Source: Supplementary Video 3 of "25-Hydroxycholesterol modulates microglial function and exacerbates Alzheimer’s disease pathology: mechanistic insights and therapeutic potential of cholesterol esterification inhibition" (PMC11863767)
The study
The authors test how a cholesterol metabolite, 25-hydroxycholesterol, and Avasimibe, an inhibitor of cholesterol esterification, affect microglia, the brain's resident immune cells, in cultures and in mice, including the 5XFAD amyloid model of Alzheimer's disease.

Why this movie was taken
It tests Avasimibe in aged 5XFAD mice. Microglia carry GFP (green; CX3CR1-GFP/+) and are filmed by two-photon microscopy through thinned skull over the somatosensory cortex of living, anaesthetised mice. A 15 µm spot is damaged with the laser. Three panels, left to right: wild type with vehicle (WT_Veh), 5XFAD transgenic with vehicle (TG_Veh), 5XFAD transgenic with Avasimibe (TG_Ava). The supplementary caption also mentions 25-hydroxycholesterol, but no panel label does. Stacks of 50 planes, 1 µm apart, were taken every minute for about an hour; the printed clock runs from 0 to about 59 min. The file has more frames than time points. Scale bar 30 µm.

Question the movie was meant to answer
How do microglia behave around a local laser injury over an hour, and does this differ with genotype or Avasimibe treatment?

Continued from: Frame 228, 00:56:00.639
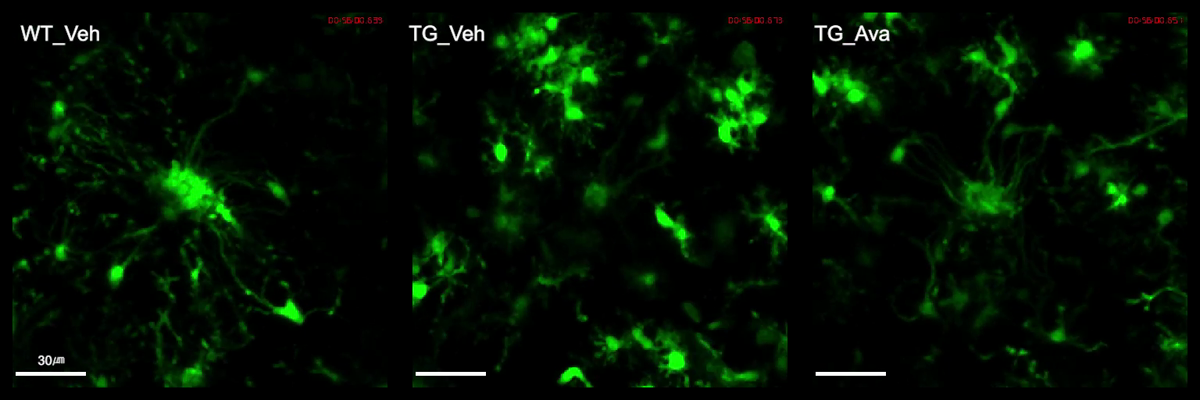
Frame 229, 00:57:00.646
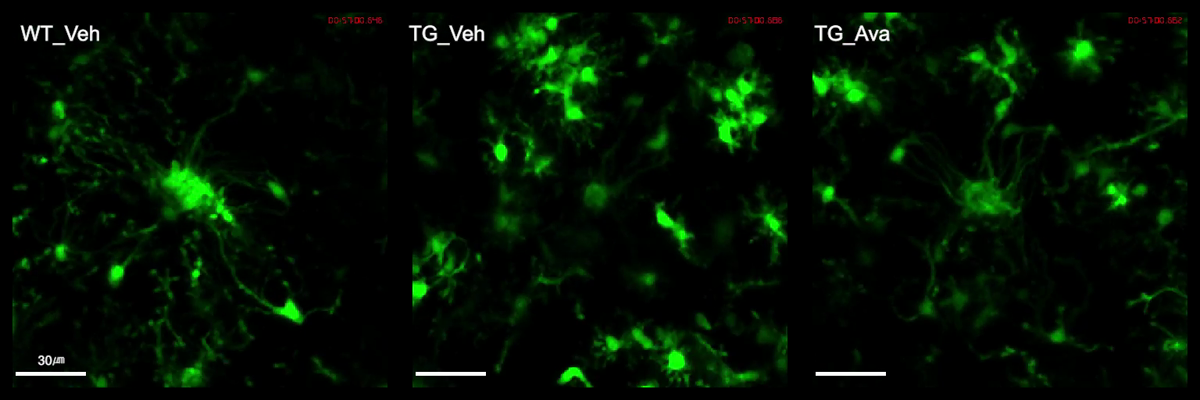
Two small GFP-positive cells are moving through the vehicle-treated 5XFAD cortex. The oval traveller goes on another 6 µm or so, away from the wound. Repeated steps of about 6–8 µm per minute fit active crawling better than a drifting fragment. It shortens slightly and becomes blunter, as a crawling cell can when it changes grip, though a small tilt or depth change would look similar.

The first free cell, which had nearly stopped ahead of it, is no longer in its place, and a dimmer, rounder body now lies about 7–8 µm farther on. It is probably the same cell turning back the way it came and shifting out of focus, but the match is uncertain. Two motile cells on one course would suit leukocytes using a shared, unlabelled vessel. The small wound ball gains no coverage.

The resident microglia keep their somata fixed and alter only short side processes. Wild-type and Avasimibe-treated cells hold their barriers and feeders within earlier fluctuations.

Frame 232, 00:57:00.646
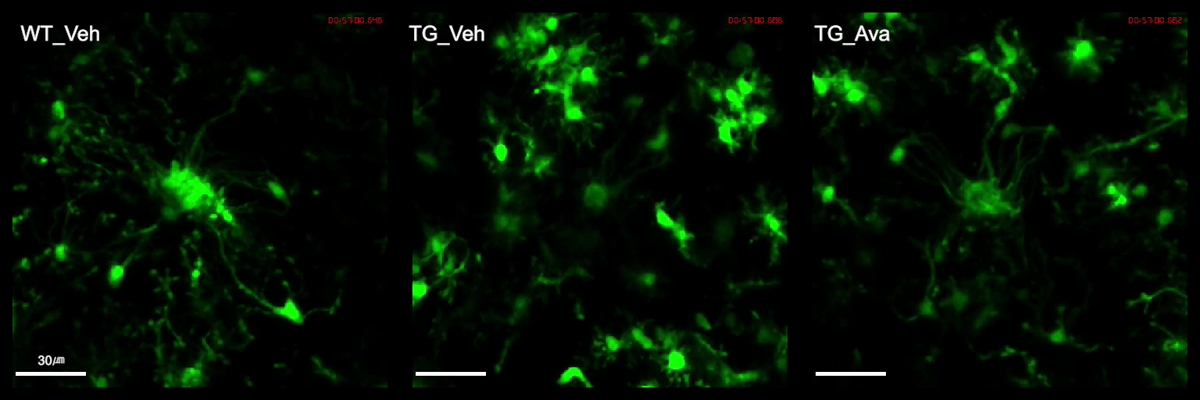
The microglia show no change here, because the printed clock stays at 57 min and the frames repeat one time point. They add no evidence about barrier stability or about whether the two small cells in the vehicle-treated 5XFAD cortex keep moving.

The held moment does show how uneven commitment is around the Avasimibe-treated wound. Cells above supply distinct feeder strands, whereas a cell roughly 65 µm below and to the right keeps an ordinary multi-directional arbor: a short upward process ends in a swelling about 12 µm from its soma, and its longest clear branch, over 20 µm, runs away from the wound. It is probably near the limit of the purine signal and still surveying its own territory. Very faint strands lie between it and the ball, however, so a thin or deeper feeder process remains possible. Distance may therefore explain some non-participation without any difference in the cells' reactive state.

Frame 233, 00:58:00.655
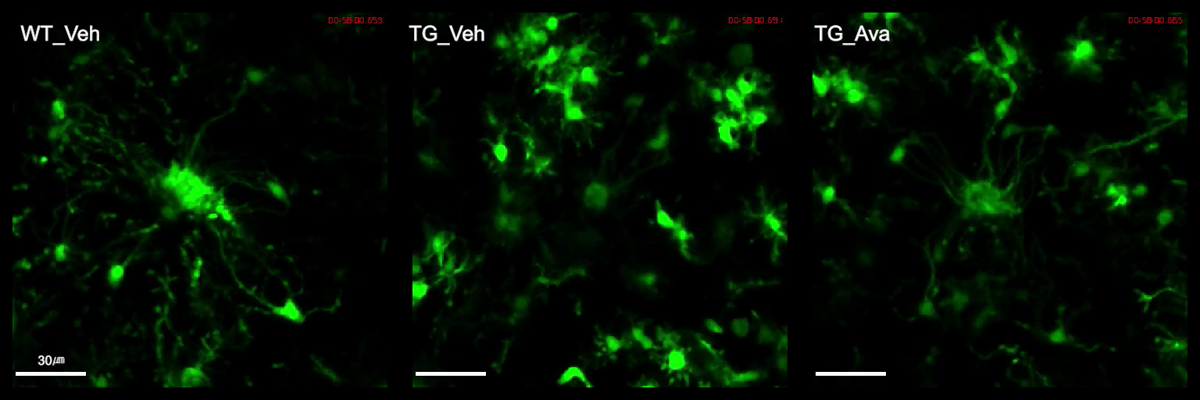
Two small GFP-positive cells are now both travelling through the vehicle-treated 5XFAD cortex. The oval one moves another 5 µm or so, slightly slower than before, with its long axis still near its path. The rounder one, now brighter and better defined at about 7 µm across, also shifts roughly 5 µm, keeping about 12 µm ahead while resident cells nearby stay put, so tissue drift cannot explain it. Its recovery strengthens last minute's uncertain match and suggests that it crossed focal depth rather than sinking away. Having lingered and doubled back, this leader moves in its own stops and starts, so the pair share a route rather than a single push. That fits leukocytes crawling along one unlabelled vessel; flow would normally carry cells far faster.

The elongated resident microglial cell reshapes its upper end into a single thin tip, 1–2 µm longer, again probing without commitment, while the small wound ball gains no coverage. Wild-type and Avasimibe-treated microglia keep their barriers and feeders within earlier fluctuations.

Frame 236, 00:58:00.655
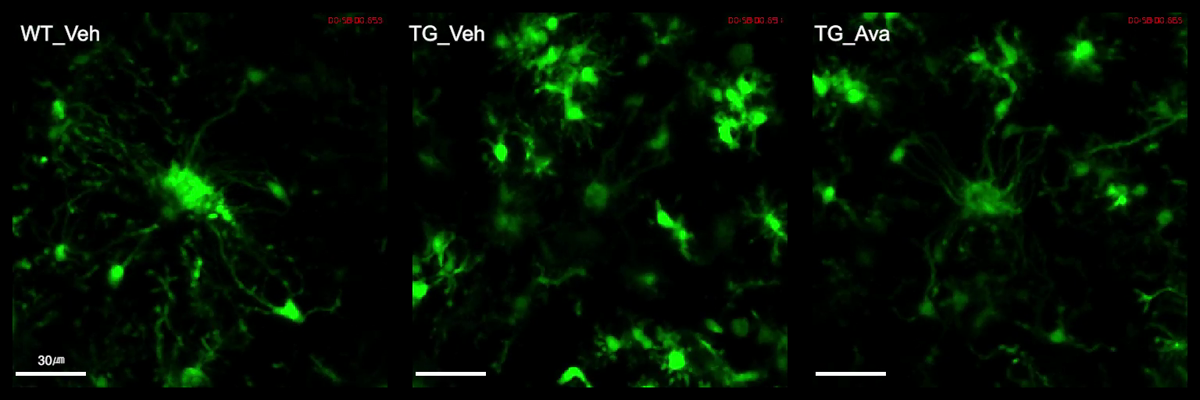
The microglia show no change here, because the printed clock stays at 58 min and the frames repeat one time point. They cannot show whether the two small travelling cells in the vehicle-treated 5XFAD cortex keep moving.

The held moment does show how few of these vehicle-treated microglia serve the wound. Several faint strands fan from the roughly 10 µm ball up and to the right, toward a cell about 35 µm away and another above it, like a sparse version of the feeder processes in the other panels. Meanwhile the bright elongated cell, only about 30 µm from the ball, sends it no clear process. The ball was absent at the start and grew for about 45 min as these strands reached it, so it is most likely tips from a few cells covering the wound thinly while closer or clustered neighbours abstain. That selectivity points to differences between cells, perhaps in P2Y12, rather than to distance alone. A phagocyte gradually rounding up or rising into focus at the same spot cannot be wholly excluded with GFP alone.

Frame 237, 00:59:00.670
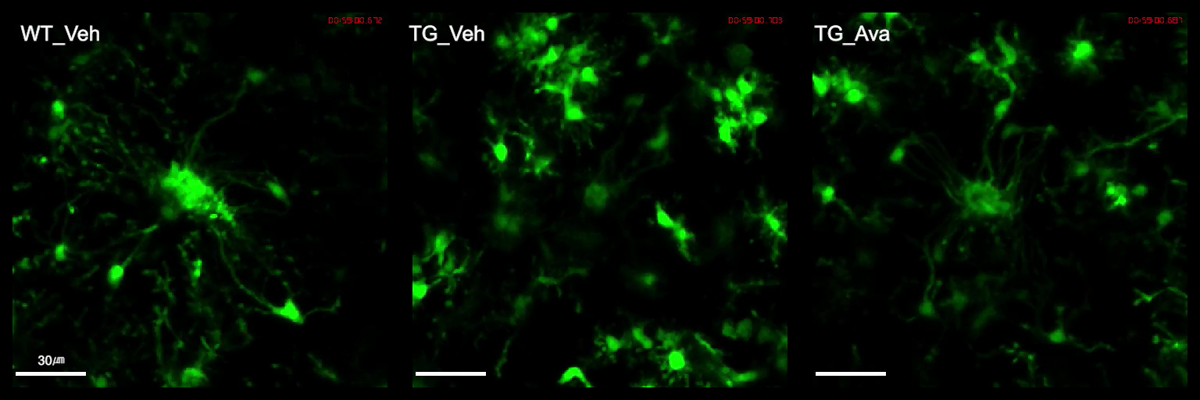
The two small travelling cells in the vehicle-treated 5XFAD cortex are closing on each other. The oval follower moves another 6–7 µm, now mostly sideways, while the rounder leader advances only about 2 µm, so their centres come from roughly 12 to 7 µm apart and their outlines nearly touch. The follower also becomes shorter and blunter. This changing gap shows that each moves at its own pace, as expected of crawling leukocytes. The leader slows close to where it halted about 15 min ago, so a narrow stretch or branch of an unlabelled vessel may hold cells up there, though contact at the same depth is unproven.

The resident microglia keep their somata fixed, and the small wound ball in this panel gains no coverage. Wild-type and Avasimibe-treated cells still hold their balls and feeder processes. The hour therefore ends with a dense barrier in wild type, a slower but sustained one with Avasimibe, and with vehicle a small, late one served by few cells; this is consistent with partial rescue, but one field each cannot establish it.

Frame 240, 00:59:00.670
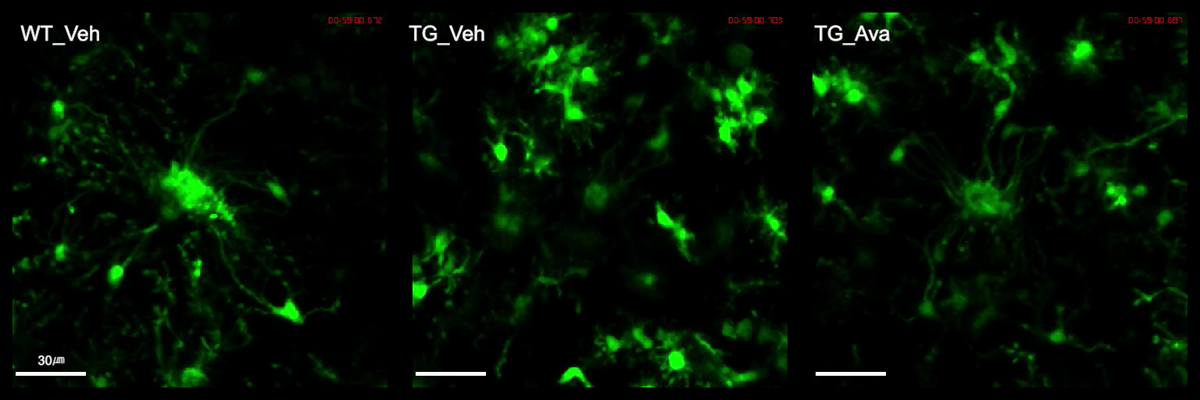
The microglia show no change here, because the printed clock stays at 59 min and the frames repeat one time point. They cannot show whether the two small travelling cells in the vehicle-treated 5XFAD cortex touch, or whether the barriers would persist beyond the hour.

The held moment does suggest that wild-type cells can commit to the wound without all visibly joining the barrier. The lower-left cell still aims the single thin process it extended in the first minutes at a dim round body beside the ball. That body was already there at time zero, so it is probably a deeper soma rather than part of the barrier. A second process, from farther left, converges on the same spot and ends in a thick, bright tip that appears to stop about 6 µm short of the dim body. The lower-right cell's long, thin process, by contrast, runs almost to the tail. The stopped tips may have met an edge already occupied, or may continue out of focus beneath the dim body, so the gap does not prove that they failed to make contact.

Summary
Microglia survey cortex with motile processes while their somata stay put. In other work, purines from a laser burn act on P2Y12 and draw processes into a barrier; this movie shows only the GFP-filled cells. Wild-type processes polarise by about 7 min and form a dense ball, about 15 µm across, by 15 min. Late tips then thicken its lower-right side from about 32 min and form a beaded tail at 40–52 min. Avasimibe-treated 5XFAD processes converge later: a loose ring around a pale burn mark at 10–15 min, a granular ball by 18–22 min and a tighter one by 28 min. It widens again, from about 18 to 22 µm, at 38–46 min and then only fluctuates. Vehicle-treated 5XFAD microglia do respond, but sparsely. A spot absent at 0 min appears by about 4–6 min, grows steadily to a ball about 10 µm across by 46 min and then levels off, fed by thin strands from about two cells while bright clusters and a nearby elongated cell send none. It is most likely a small process barrier, although a phagocyte moving into focus cannot be wholly excluded.

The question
The movie answers partly. It clearly shows that wild-type microglia surround the injury by sending processes rather than moving their somata (0, 7, 15 and 37 min). The difference between fields is one of degree: the vehicle-treated 5XFAD response is slower and smaller (6, 15, 30 and 46 min), not absent, and the Avasimibe-treated one is intermediate in timing and much larger (15–30 and 46 min), consistent with partial rescue. A weaker response in plaque-bearing cortex agrees with other amyloid mice (PMC3620049). With one field per condition, differences in injury strength, imaging depth, local cell density or plaque load could also explain it; a burn mark is visible at 0 min with Avasimibe but not in the vehicle-treated 5XFAD field. In another vehicle-treated wild-type movie from this study, the ball fills in at about 15–21 min, so the Avasimibe delay alone may lie within normal variation. The movie shows neither the mechanism nor any role for 25-hydroxycholesterol.

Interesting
First, wild-type tips arrive in a second, one-sided phase after 32 min. First responders, or continuing leakage, may relay a signal; the late growth is clear, but its cause is a guess. An ATP sensor, with P2Y12 blocked after 30 min, would test this.

Second, 5XFAD cells participate unequally with or without the drug: some send several strands, while a bright cell with thick processes about 55 µm from the Avasimibe-treated wound, and an elongated one only 30 µm from the vehicle-treated wound, send none visible. Distance alone cannot explain the second; reactive state might. I am moderately sure of the pattern. Plaque labelling, later P2Y12 staining of the same cells and injuries at set distances would separate these causes.

Third, two small GFP-positive cells travel through vehicle-treated 5XFAD cortex, one from about 28 min and one from 46 min. Both slip past the wound's edge without stopping and follow nearly the same route about 20 min apart, mostly at 4–8 µm per minute; the first halts, doubles back and meets the second at 59 min. They may be monocytes patrolling one vessel. I am sure they move, but unsure of their identity. A vessel dye, with CCR2 reporters and Ly6C or lymphocyte markers, would test this.

